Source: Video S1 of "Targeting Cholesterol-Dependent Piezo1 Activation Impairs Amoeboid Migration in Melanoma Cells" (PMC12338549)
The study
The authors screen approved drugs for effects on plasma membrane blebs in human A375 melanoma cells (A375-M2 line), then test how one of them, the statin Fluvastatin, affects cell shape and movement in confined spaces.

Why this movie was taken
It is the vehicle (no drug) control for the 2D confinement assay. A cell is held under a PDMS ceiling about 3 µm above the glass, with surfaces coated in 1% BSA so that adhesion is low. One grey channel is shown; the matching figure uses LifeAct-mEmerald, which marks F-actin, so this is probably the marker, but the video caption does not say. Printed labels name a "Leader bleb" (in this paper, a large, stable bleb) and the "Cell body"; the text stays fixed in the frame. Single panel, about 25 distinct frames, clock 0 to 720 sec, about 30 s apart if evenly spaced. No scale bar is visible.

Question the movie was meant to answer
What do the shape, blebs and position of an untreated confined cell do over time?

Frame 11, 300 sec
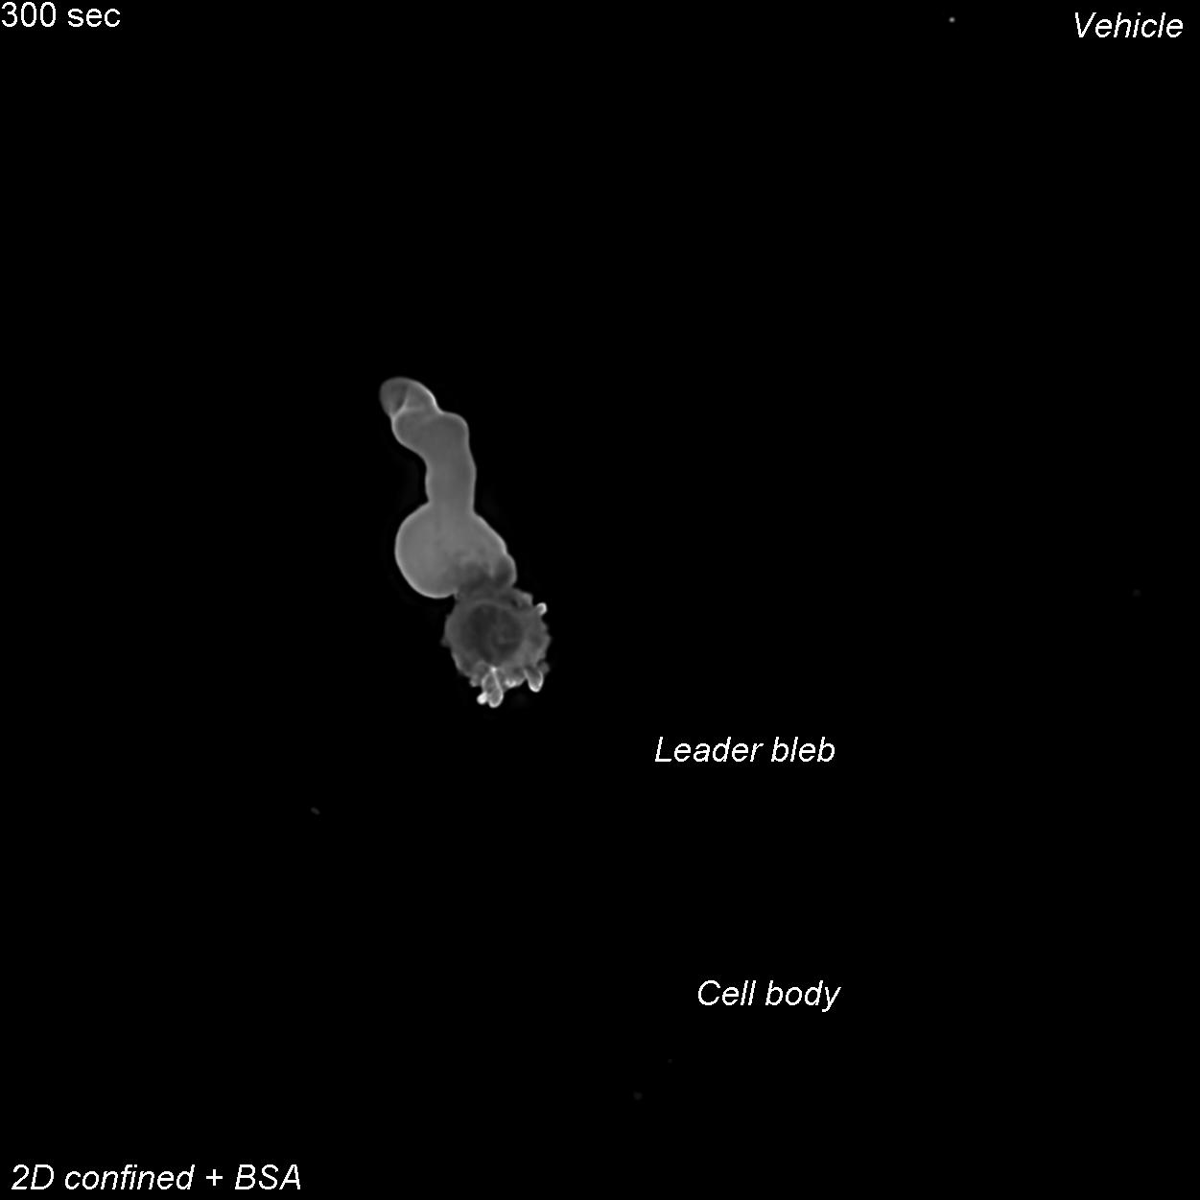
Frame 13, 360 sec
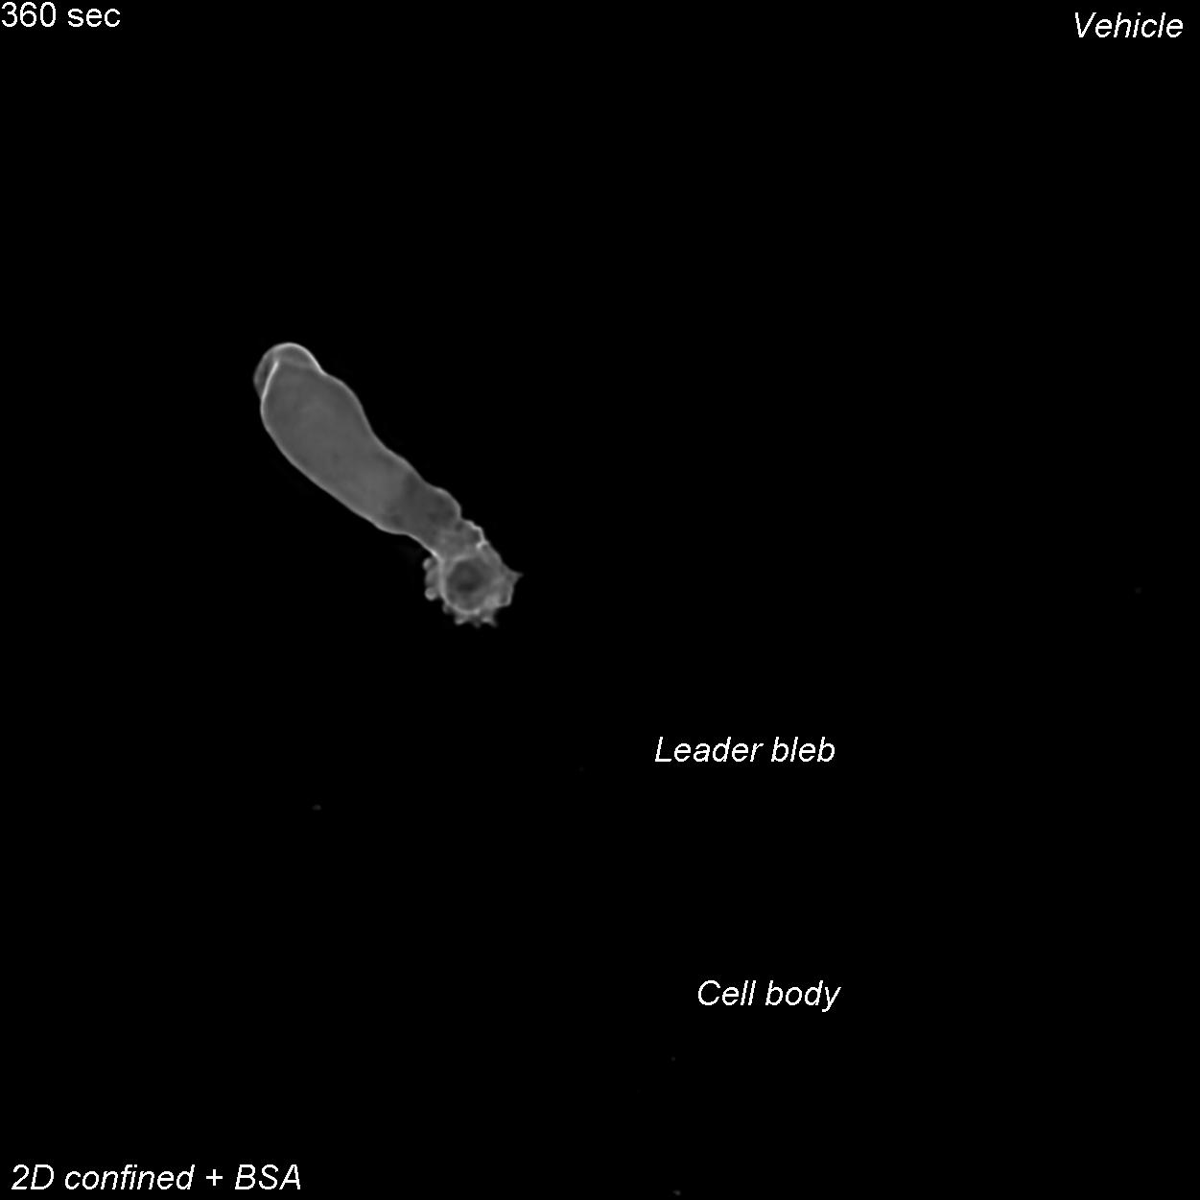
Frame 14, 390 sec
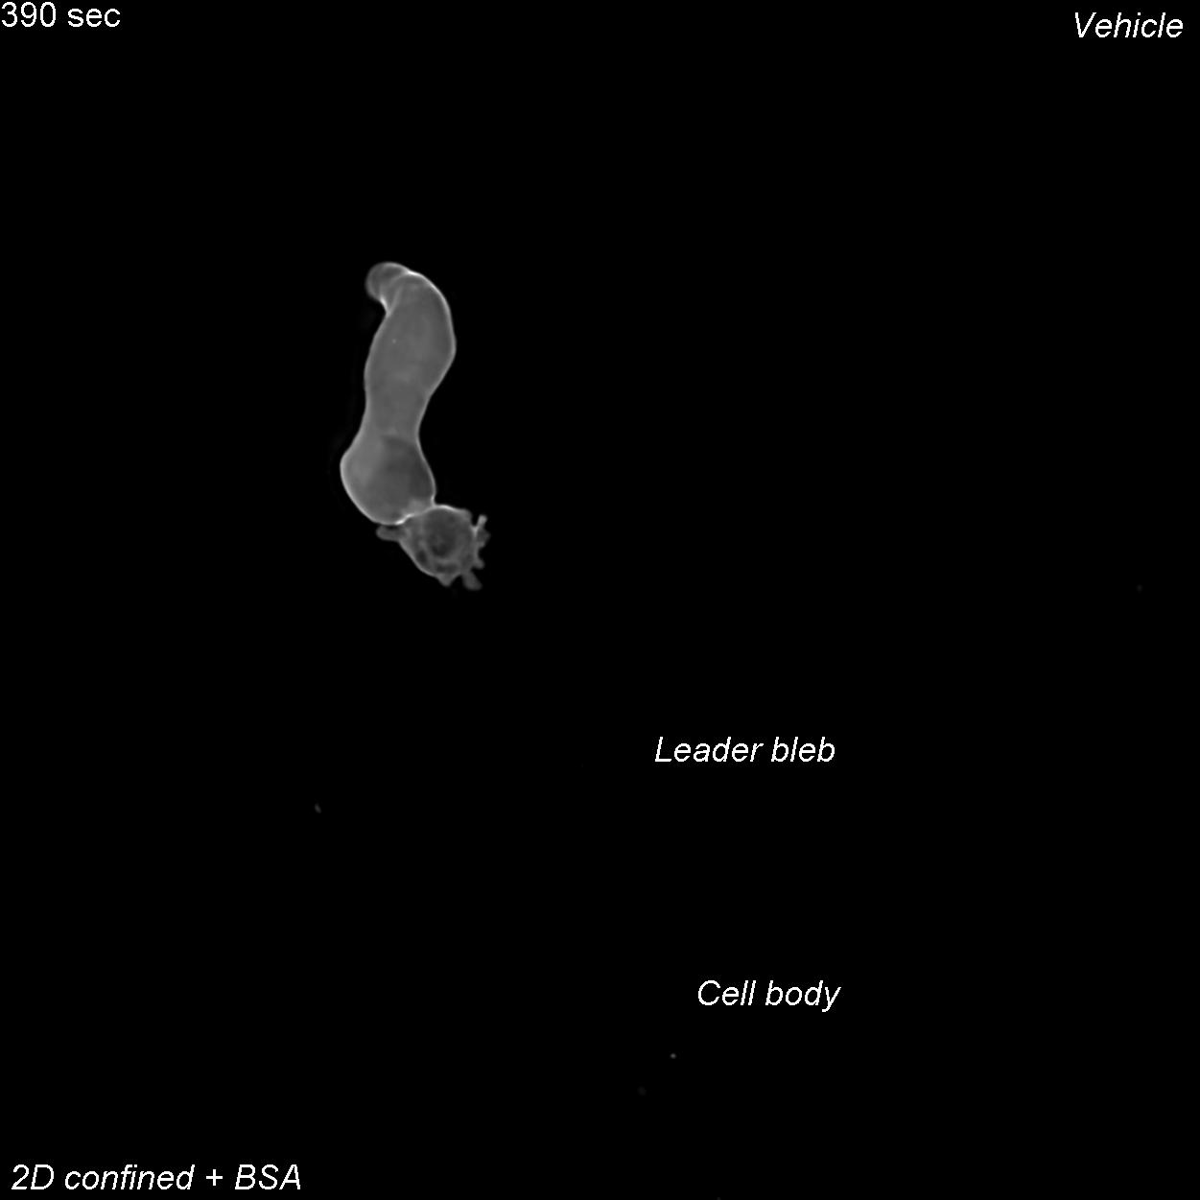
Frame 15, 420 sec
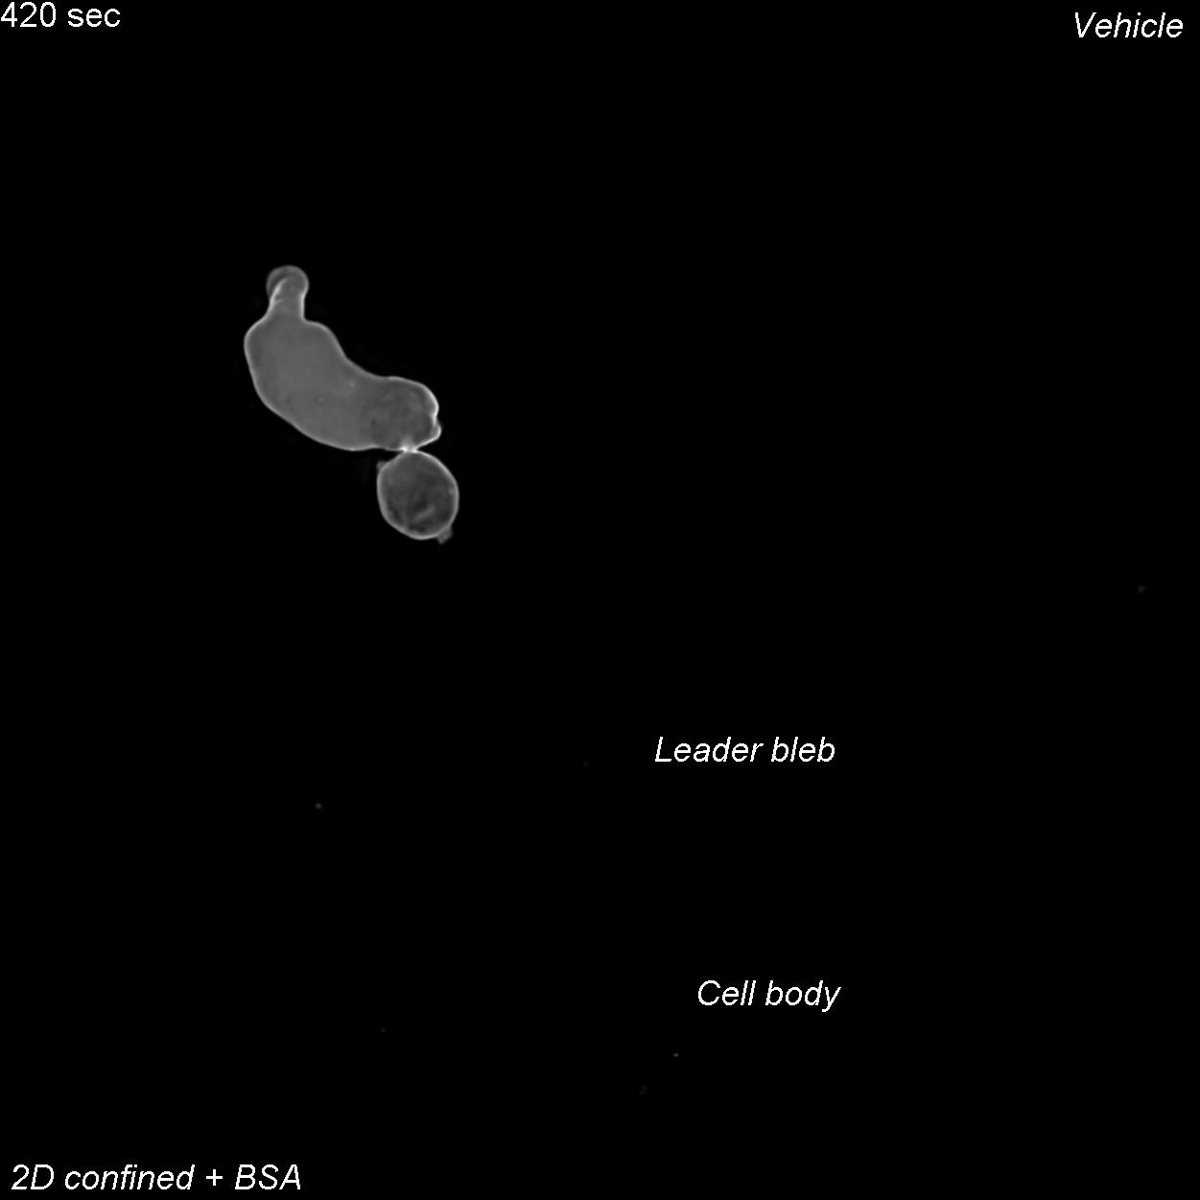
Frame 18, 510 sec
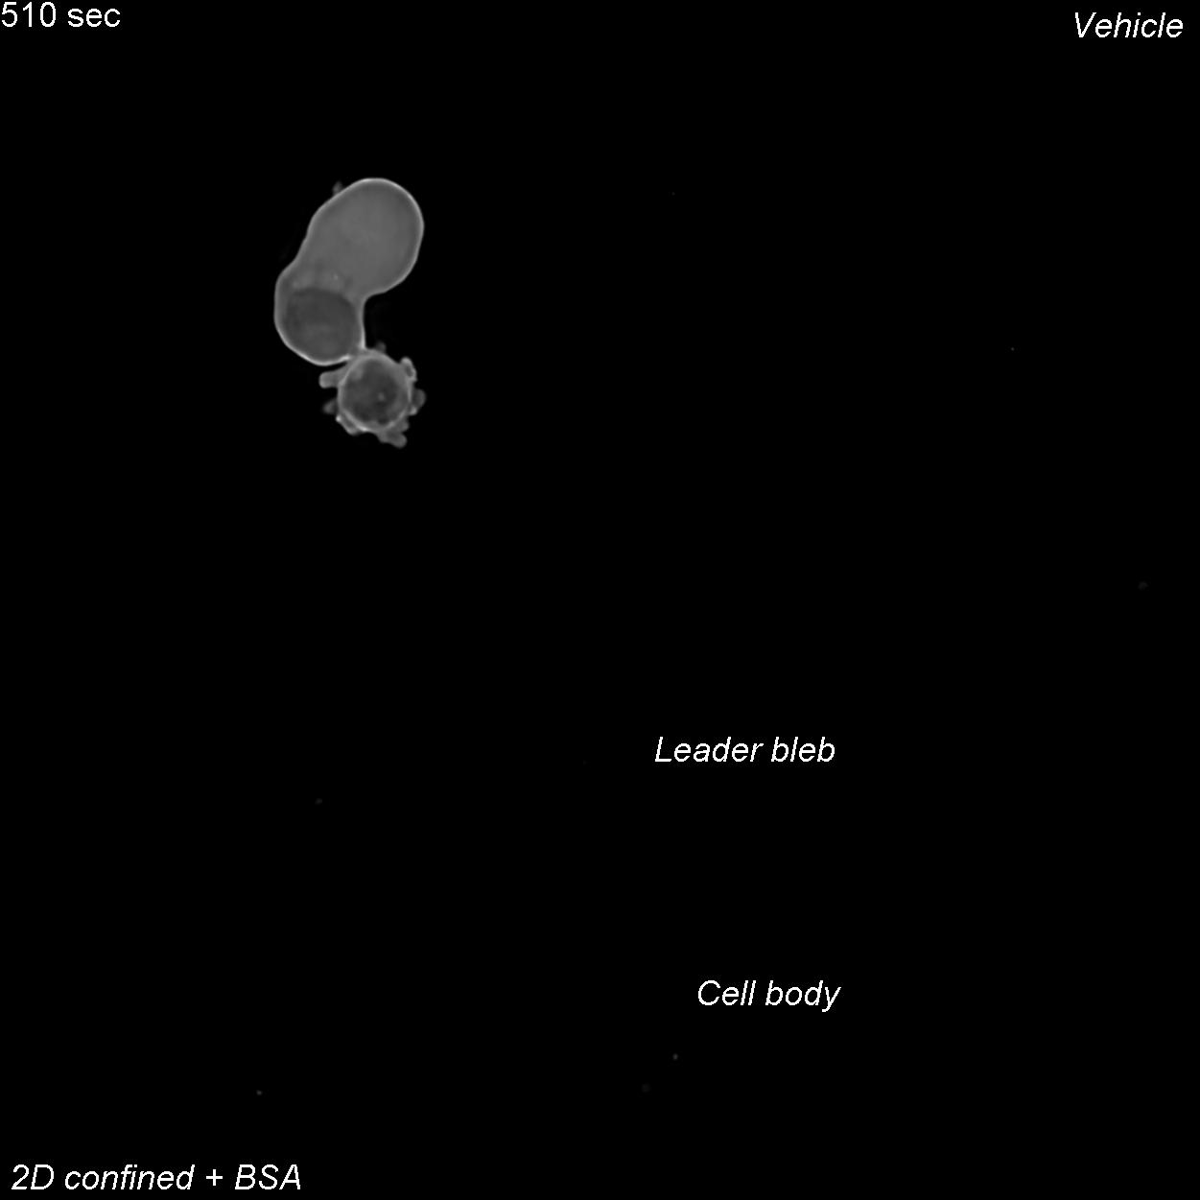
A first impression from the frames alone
Nucleus or a large organelle mass may pass from the body into the leader bleb. Seen: the dark area nearly fills the body at 240 sec and becomes smaller through 360 sec, while dim material enters the bleb base through an opened neck (300 to 360 sec). The neck then closes behind it (390 sec). A sharply bounded dim region lies in the bleb base at 510, 540 and 630 sec, but is hard to see at 480 sec. Known: earlier work found leader blebs generally exclude the nucleus and most organelles [PMC4522647]. Inference: all or part of the nucleus may have changed compartments, which would swap the roles of bleb and body. Organelle-rich cytoplasm remains possible because there is no nuclear marker.

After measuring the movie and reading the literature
Cell's dark core moves into its leading bleb
In one confined melanoma cell, dim material from the rear cell body (possibly the nucleus, which was not labelled) passed through the narrow neck into the large front bleb within about two minutes and stayed there, leaving a small, blebbing rear remnant.

The deciding test is missing: there is no nuclear or organelle marker, and this is one event in one untreated cell. What follows separates the movement, which is seen, from the identity of what moved, which is not.

A confined melanoma cell that crawls by a leader bleb has a rear body and a clear front bleb joined by a narrow neck. Earlier work on the same cells reports that the bleb generally excludes the nucleus and most organelles. In this cell that arrangement appears to change.

Up to 240 s the body holds a dark area of 84-109 um2, slowly declining, and the bleb is nearly uniform. The dark area then falls to 61, 31, 15 and 8 um2 at 270-360 s. The neck opens and dim material lies across it and in the bleb base. By 390 s the neck is pinched again. The body has gone from 13.9k to 5.1k px and the bleb from 13.5k to 20.0k px. Afterwards a dim region stays in the bleb base: mottled at 420-450 s, faint in the soft frame at 480 s, and an oval of 51-67 um2 with a sharp front edge at 510-630 s. The same fit on early blebs finds a less complete edge, although the bright cortex beside the oval supplies part of the difference. The front-edge contrast is clear at 510-540 s and only slightly beyond control later.

Bulk transfer of body contents is therefore well supported. I favour the nucleus, whole or mostly so, at little better than even odds: the later oval is smooth, and the shrunken body could barely hold the original dark area. Against it, the oval is smaller and paler than that area, a ringed dark disc remains in the body at 330-360 s, and dark texture persists there afterwards. Organelle-rich cytoplasm, or only part of the nucleus, could have crossed. A DNA or lamina label would decide. The cause is untested.

The Fluvastatin movie shows no such region in any bleb by eye over 38 frames. It is one differently treated cell and says nothing about drug effect or frequency. The text passages, Figs. 1 and 5 and the supplement text do not mention the event, although Fig. 1D shows this cell with the usual labels; Figs. 2-4 were not opened. In the literature I could open, nuclei deform or rupture under imposed confinement, but I found no report of one crossing a self-made bleb neck. PMC8684732, a likely source, was unavailable, so absence is provisional.

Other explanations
1. Organelle-rich cytoplasm (ER, mitochondria) enters the bleb and the nucleus stays in the body (about 25%). For: the ring around the body disc looks complete at 330 s, with a lighter gap between disc and neck mass; mottled bleb base at 420-450 s; paler oval; the body stays dark and textured. Against: that disc shrinks from 61 to 8 um2 in 90 s, hard for a whole nucleus unless it changes height or is tilted; a smooth-edged oval later sits in the bleb.
2. Nucleus splits, or only part of it crosses (about 15%). For: dark lobes on both sides of the neck at 300-330 s, an oval smaller than the original area, dim content left in the body. Against: no bridge visible later.
3. Optical effect: fold, thickness or focus change (about 5%). Focus varies (frames 17, 19, 20 softer) and the oval's contrast varies. Against: the region recurs in one place over many frames, and the body-to-bleb area shift does not depend on internal grey level.
4. The bleb retracts and a new one forms between frames: rejected within the 30 s sampling, since shape and neck are continuous in frames 9-14.

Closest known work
Nearest opened: PMC4522647: same A375 leader blebs; says the bleb 'generally excluded the nucleus' and membranous organelles are largely excluded, and tests a neck diffusion barrier. Left as new: one cell in which dim body content crosses the neck. 'Generally' allows exceptions; the passages read show none. PMC8253594 (opened): same laboratory and cells; neck needs ADF/cofilin; no nuclear transit in passages found. Keyword passages only, none describing a nucleus entering a leader bleb: PMC4328143, PMC9053814, PMC8423822, PMC13364714, PMC13286362. PMC12933115 and PMC9859759, opened: nuclear blebs and rupture in confined melanoma cells, and passage through imposed constraints. PMC9376816 and PMC7577492 (abstract only): nuclei deform through imposed obstacles or confinement. PMC8684732, a survey of confined cancer cell anatomy, could not be opened and is the likeliest place for a prior report; a paper on emerin from the same laboratory, remembered only, was not found.

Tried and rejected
Automatic Otsu outlines of the dim bleb region were noisy and also flagged pale bleb edges in early frames, so they do not separate before from after by area alone; ellipse fits with control blebs were used instead, with the cortex caveat given. First watershed cut bodies at the text mask and split blebs, replaced by hand seeds (frame 8 body still clipped). Frame 14 profile discarded because the line runs close to the cell edge. Body/bleb mean ratio in the small late body is inflated by its bright rim and not used. Total intensity was not used because scaling and focus vary.

